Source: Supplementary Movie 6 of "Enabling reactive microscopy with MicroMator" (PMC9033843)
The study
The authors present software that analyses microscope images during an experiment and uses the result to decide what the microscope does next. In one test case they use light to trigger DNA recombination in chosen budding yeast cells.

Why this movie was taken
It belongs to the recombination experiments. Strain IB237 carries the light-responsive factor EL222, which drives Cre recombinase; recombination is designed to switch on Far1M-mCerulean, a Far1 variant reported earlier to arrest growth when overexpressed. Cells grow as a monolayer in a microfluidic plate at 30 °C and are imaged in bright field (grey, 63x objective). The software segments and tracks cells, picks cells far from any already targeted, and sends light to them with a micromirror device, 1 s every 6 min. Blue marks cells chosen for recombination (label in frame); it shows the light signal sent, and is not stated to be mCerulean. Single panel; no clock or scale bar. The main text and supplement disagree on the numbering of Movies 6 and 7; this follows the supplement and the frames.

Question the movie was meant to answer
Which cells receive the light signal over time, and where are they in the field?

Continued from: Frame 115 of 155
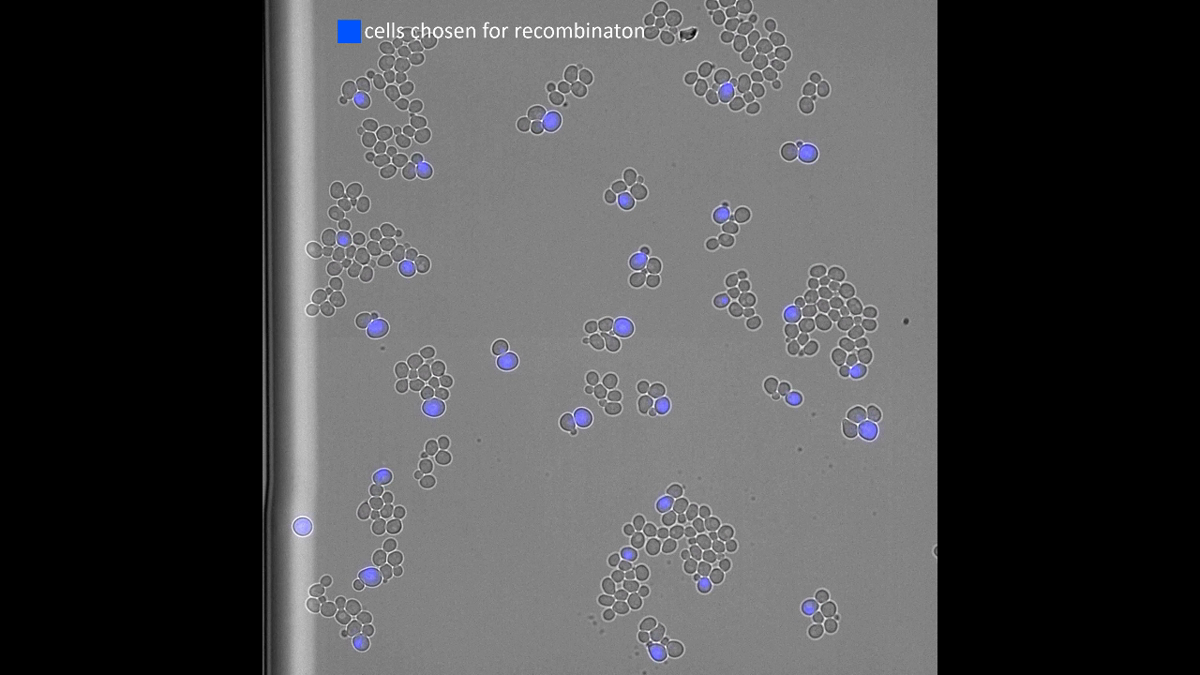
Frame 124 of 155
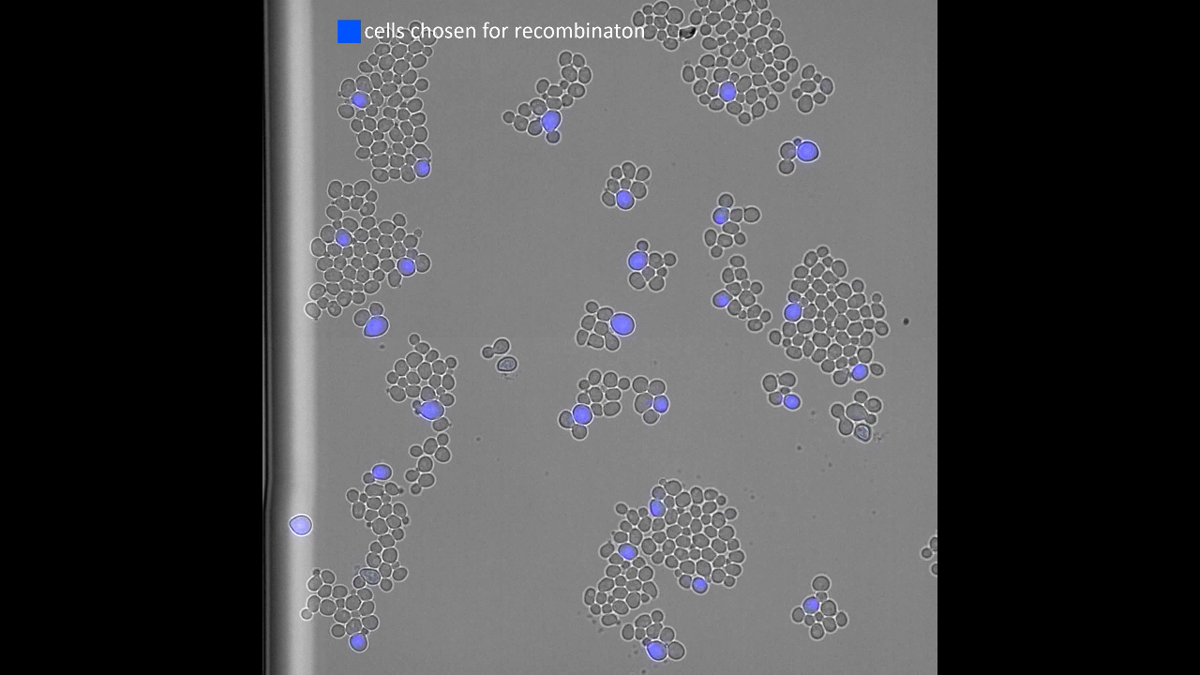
Some enlarged targeted yeast are now dying, so restrained division with continued growth may have a cost. Three swollen marked cells abruptly collapse, each within one frame, into small, granular remains with almost no signal: one in an isolated pair and one in a cluster near the wall at frame 121, then one on the far side at frame 122. Granular material appears just outside them, so lysis is likely. Continued enlargement could raise wall tension, and in other work oversized G1-arrested yeast dilute their cytoplasm and lose function (PMC6386581). Light damage is also possible, and marked cells at least as large survive, so size alone doesn't decide it.

The signal's loss with collapse suits leakage of a soluble protein such as Far1M-mCerulean, though failed tracking could also remove an overlay.

Unmarked cells fill the gaps in clusters near the wall and in the lower colony. The block still leaks: one marked cell below the caption and the arrowed cell near the wall each become pointed and then bud from that tip, and several others stay large and pointed, suggesting polarised growth. Some unmarked partners do the same. The partner of the dead isolated cell becomes pointed before it buds through a narrow neck, as does a neighbour of the dead far-side cell. They may carry recombined DNA or Far1M without being lit.

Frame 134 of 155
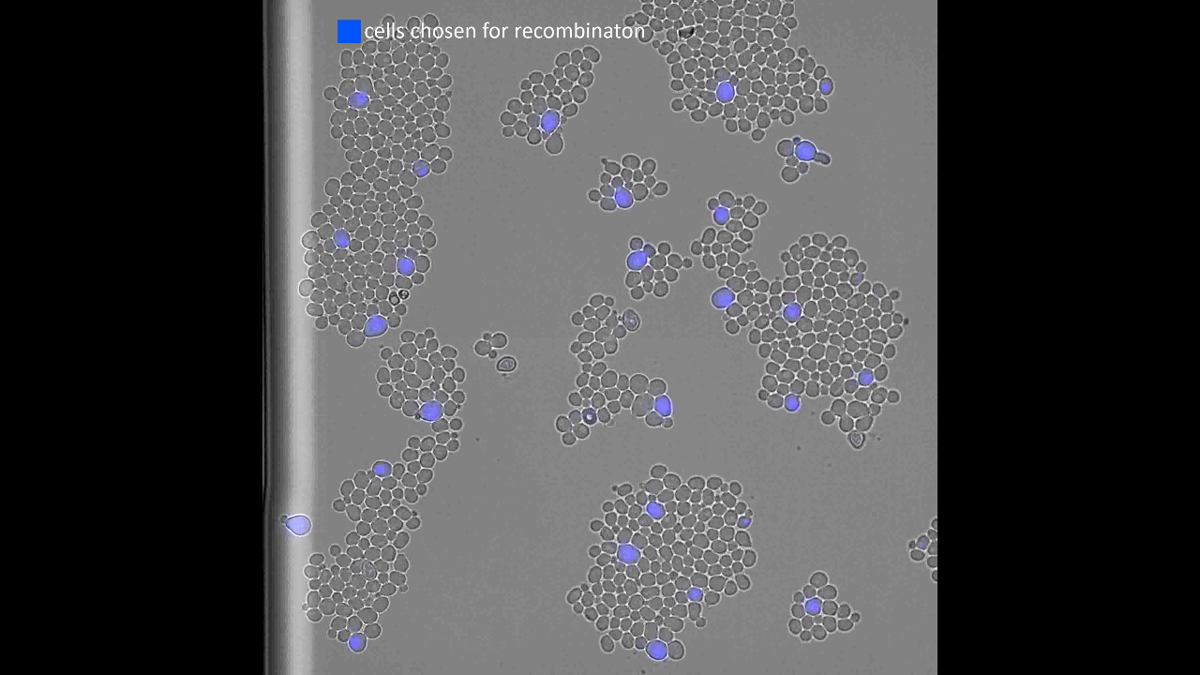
Unmarked yeast keep dividing while further targeted cells swell or die, so the growth difference now shapes the whole monolayer. Unmarked clusters have expanded until colonies along the wall touch, and the colony opposite has absorbed smaller groups. Some marked cells there and in the lower colony enlarge without clear new buds, as expected if Start is restrained without stopping biosynthesis, but several others continue to bud.

Two more marked central cells collapse abruptly. One shrinks at frame 126 to a dense, dark body that keeps part of its signal; the next empties at frame 127 into granular remains and loses almost all of it. The second was about the largest target, so overgrowth remains a likely cause, with light damage possible. Death is not confined to marked cells: two adjacent small unmarked cells at the edge of the wall colony turn dark and shrunken together at frame 127, so some other stress may also act.

The block leaks late, often at a pointed pole. A swollen marked cell beside the wall colony becomes pointed and grows a full-sized, unmarked bud from its tip; the isolated far-side cell extends an elongated, unmarked projection; and the long-unbudded wall cell forms a small bud-like knob. Polarised growth is active in all three, though nuclear division isn't shown. Small cells at the edges of the upper, lower and right-hand colonies gain signal, consistent with new targets being chosen as growth opens distance from older ones.

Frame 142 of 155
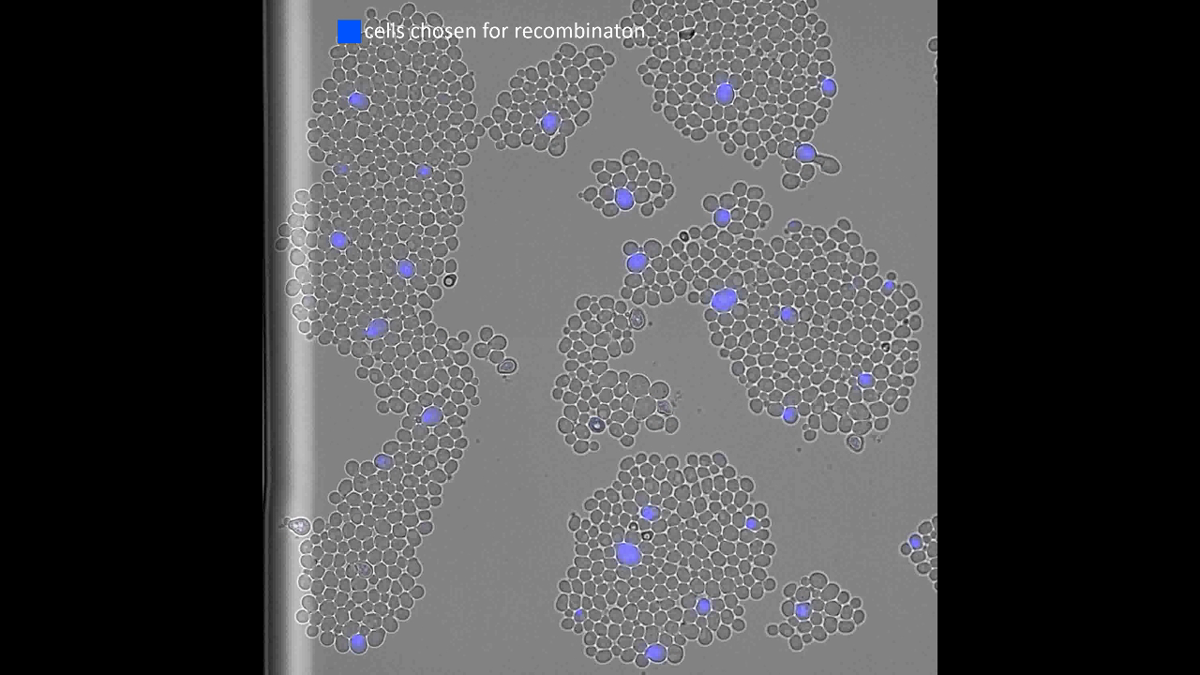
More overgrown targeted yeast die while unmarked lineages keep dividing. The marked cell on the wall shrinks, turns granular and loses its signal at frame 137, before its tip knob grows much, so the late budding I suggested never became a visible division. One frame later a large marked cell in a central cluster breaks down, leaving ragged, granular material beyond its former outline; its faint signal then fades. That favours rupture and leakage over failed tracking alone, probably because the wall or cytoplasm no longer copes with continued enlargement. Yet small unmarked cells die too: one at the edge of a central cluster and two near each other in the lower colony turn dark and shrunken within single frames, so overgrowth cannot explain every death.

Two targets that gained signal later, in the right-hand and lower colonies, swell fastest and are now the largest marked cells, while several older swollen targets start to dim and turn patchy. The far-side cell's projection lengthens and widens at its end but remains unmarked, as expected of an elongated bud still receiving secretion, though nuclear entry and division can't be seen.

Unmarked growth fuses the wall colonies and joins a central cluster to its larger neighbour. Small cells near the edges of the lower and right-hand colonies, and one in the wall colony, gain signal, extending target selection into the new generations while older targets persist nearby.

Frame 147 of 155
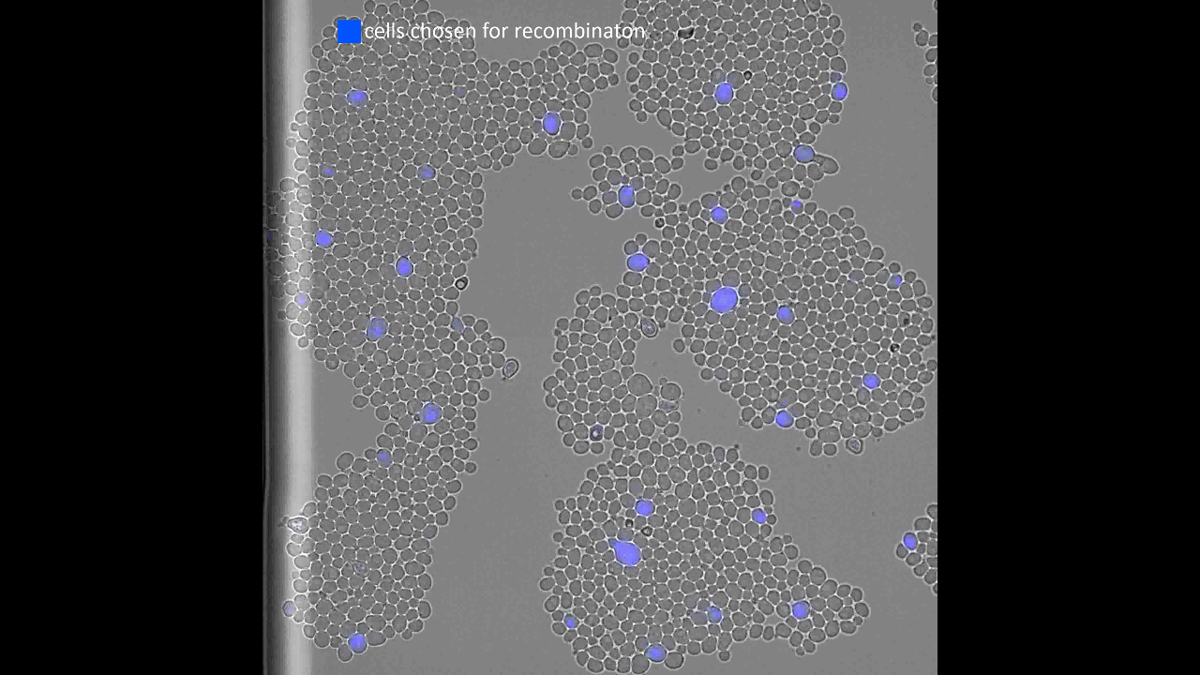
Unmarked yeast keep dividing fast enough to close the remaining gaps: the small cluster beside the lower colony joins it, the upper cluster fuses with the wall colony, and the central groups merge further with the right-hand colony. Targeted cells stay scattered within this growth, consistent with partial G1 restraint, although one at the edge of the lower colony enlarges an unmarked bud at its pointed pole.

The giant marked cell in the lower colony becomes pointed and keeps a tapered tip. Polarised secretion is probably still active, though crowding could also deform it. Its tip carries the signal, unlike the far-side cell's projection, which fits cytoplasm still continuous with the cell body; no bud neck or division is visible.

One swollen marked cell in the wall colony turns patchy and fades, perhaps an early stage of death, but it keeps its outline. The far-side cell also dims, without collapsing, and its projection has stopped lengthening. Since another cell dims and recovers, fading alone isn't evidence of lysis. A small cell between the upper and right-hand colonies and one at the wall edge gain signal, probably as newer targets.

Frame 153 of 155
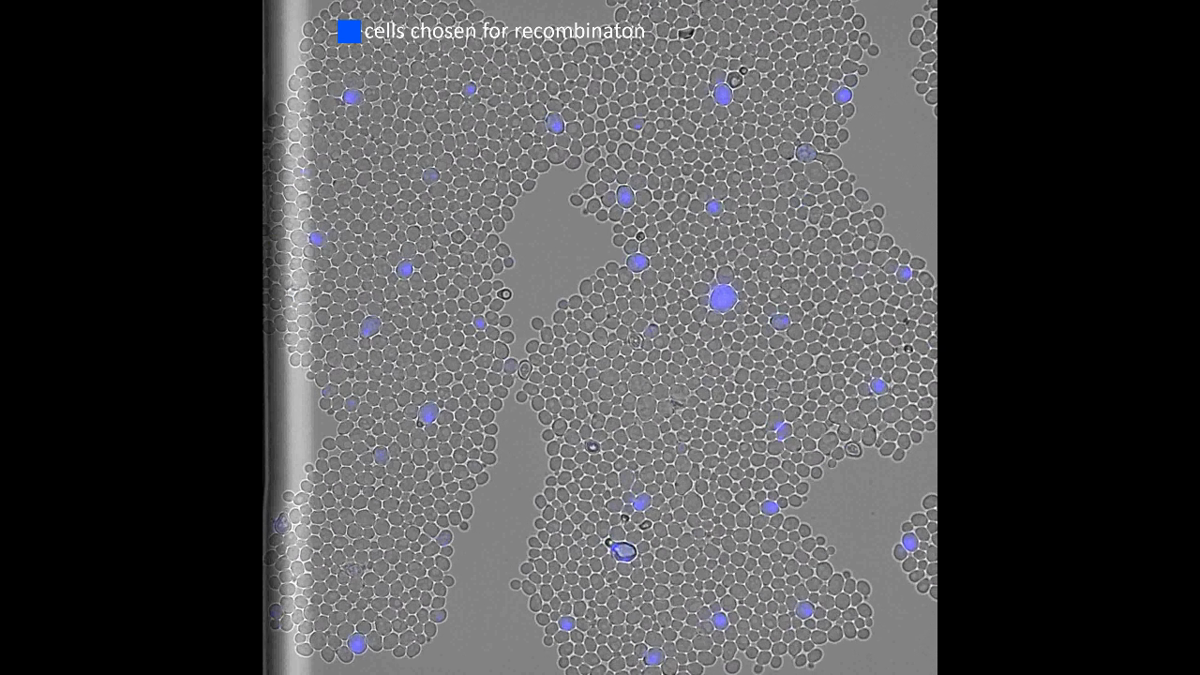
Lysis claims the giant targeted cell in the lower colony. Its signal turns mottled at frame 149, then within one frame it shrinks to a dark-edged remnant whose signal falls over the next few frames. That suits a ruptured cell leaking soluble protein, probably after wall or cytoplasm failed under prolonged enlargement. The pointed tip I read as polarised growth never became a bud. The even larger marked cell in the right-hand colony survives, so size alone still doesn't set the time of death. An unmarked cell beside a target in the upper colony also turns dark and shrunken. The far-side cell becomes paler and granular but remains intact.

Unmarked yeast keep dividing. The wall colony is now continuous with the upper colony along the top, and the upper, right-hand and lower colonies form one sheet, so only a narrow gap separates the wall colony from the central part. Small cells in the wall and upper colonies gain signal, probably newer targets.

The display begins to lose cells. The small target between the upper and right-hand colonies was brightly marked to frame 150, with the patch straddling the cell's edge, then is unmarked. A target beside the wall vanishes for two frames and returns, and where colonies collide another mark vanishes and returns lying across two cells. Intact cells would hardly lose and remake protein that fast, so what is shown probably also depends on where tracking sends the light.

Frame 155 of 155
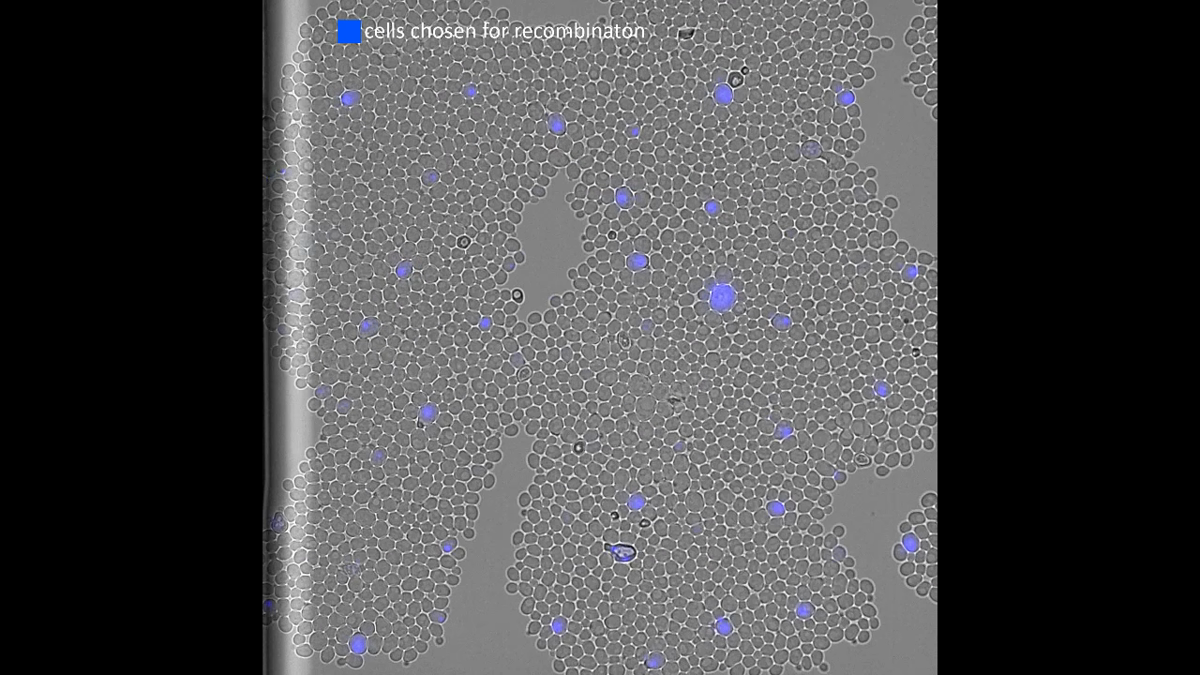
Unmarked yeast extend the merger: continued budding joins the wall colony to the central part of the sheet along a broad front, leaving the gap above the junction as a shrinking pocket and a narrowing wedge below it. Targeted cells remain scattered within this sheet, consistent with restrained Start, though their neighbours are now dividing cells rather than open space.

Signal strengthens in a small cell at the wall colony's free edge and appears faintly in a few others, probably newer targets. One marked cell against the wall, the one that vanished and returned before, fades over two frames and can no longer be identified, without a visible collapse; lost tracking or dense growth pushing it under the bright wall could explain this. The mark where colonies collided vanishes and returns again, strengthening my tracking or display explanation.

The lower-colony remnant still holds some signal, so leakage is incomplete. The largest marked cell survives, now slightly mottled; a similar change preceded lysis in the lower giant, but two frames can't establish that it is dying.

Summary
Light should activate EL222, inducing Cre; recombination then permanently enables Far1M expression, which should restrain Start while biosynthesis continues. No clock is shown, so times are frame numbers; frames 1–47 are a title card and 70–104 were held for a caption. At frames 49–51 a faint tint already separated the targets from other cells. It stayed flat to frame 54, then rose in the same cells, about 28 of them plainly visible by frame 60, while marked and unmarked cells kept budding; this fits delayed Far1M production. Growth began to diverge at frame 69. By frame 115 about ten targets, mostly large mothers, had swollen with no new bud that grew on, while about as many still budded. From frame 121 to 150 eight swollen targets collapsed, probably by lysis; a few small unmarked cells died too. Unmarked growth took the field from roughly 85 cells to well over a thousand and fused most colonies by frame 155. Unlit neighbours in the same field support a partial G1 restraint, but recombination and cell-cycle stage were not measured, and lit cells without Far1M are missing.

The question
The movie answers this largely, but not exactly. The first targets were dispersed across the whole field from the start, usually one per pair or cluster. Two more gained signal between frames 106 and 115, one in a central cluster and one in the lower colony. From about frame 119 further marks appeared, mainly in small cells near colony edges, while older targets persisted inside colonies, so marked cells remain scattered in the final sheet. The display isn't a pure light mask: its plateau then rise, its bright patch inside cells and its loss on collapse resemble a cellular fluorescent protein. Yet late marks vanish and return in intact cells or straddle cell edges, so they probably also depend on where light is sent. The movie therefore cannot establish exactly when each cell received light.

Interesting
Targeted cells died at different times, while the largest survived to frame 155. Wall failure or cytoplasmic dilution after overgrowth (PMC6386581) could explain this, but the small unmarked deaths could not be. Collapse is clear; its cause is uncertain. Lit cells lacking the Far1M cassette, osmotic support and a viability dye would help separate overgrowth from light damage.

Several swollen targets became pointed and then budded from the tip, and one extended a long projection by frame 134. This could be delayed budding or mating-like polarity, since Far1 also recruits Cdc24 during the pheromone response (PMC9027094). The shapes are clear, but their identity is open. Septin and nuclear markers, and a Far1M mutant unable to bind Cdc24 if that site is intact, could distinguish them.

Some unmarked partners of targets also became pointed before budding, from about frame 112, or enlarged. They might have inherited recombined DNA or Far1M, or received stray light, and stay dark because they are not lit themselves. Confidence is low. Lineage tracking with separate light-mask and mCerulean channels, plus single-cell genotyping, would test this.

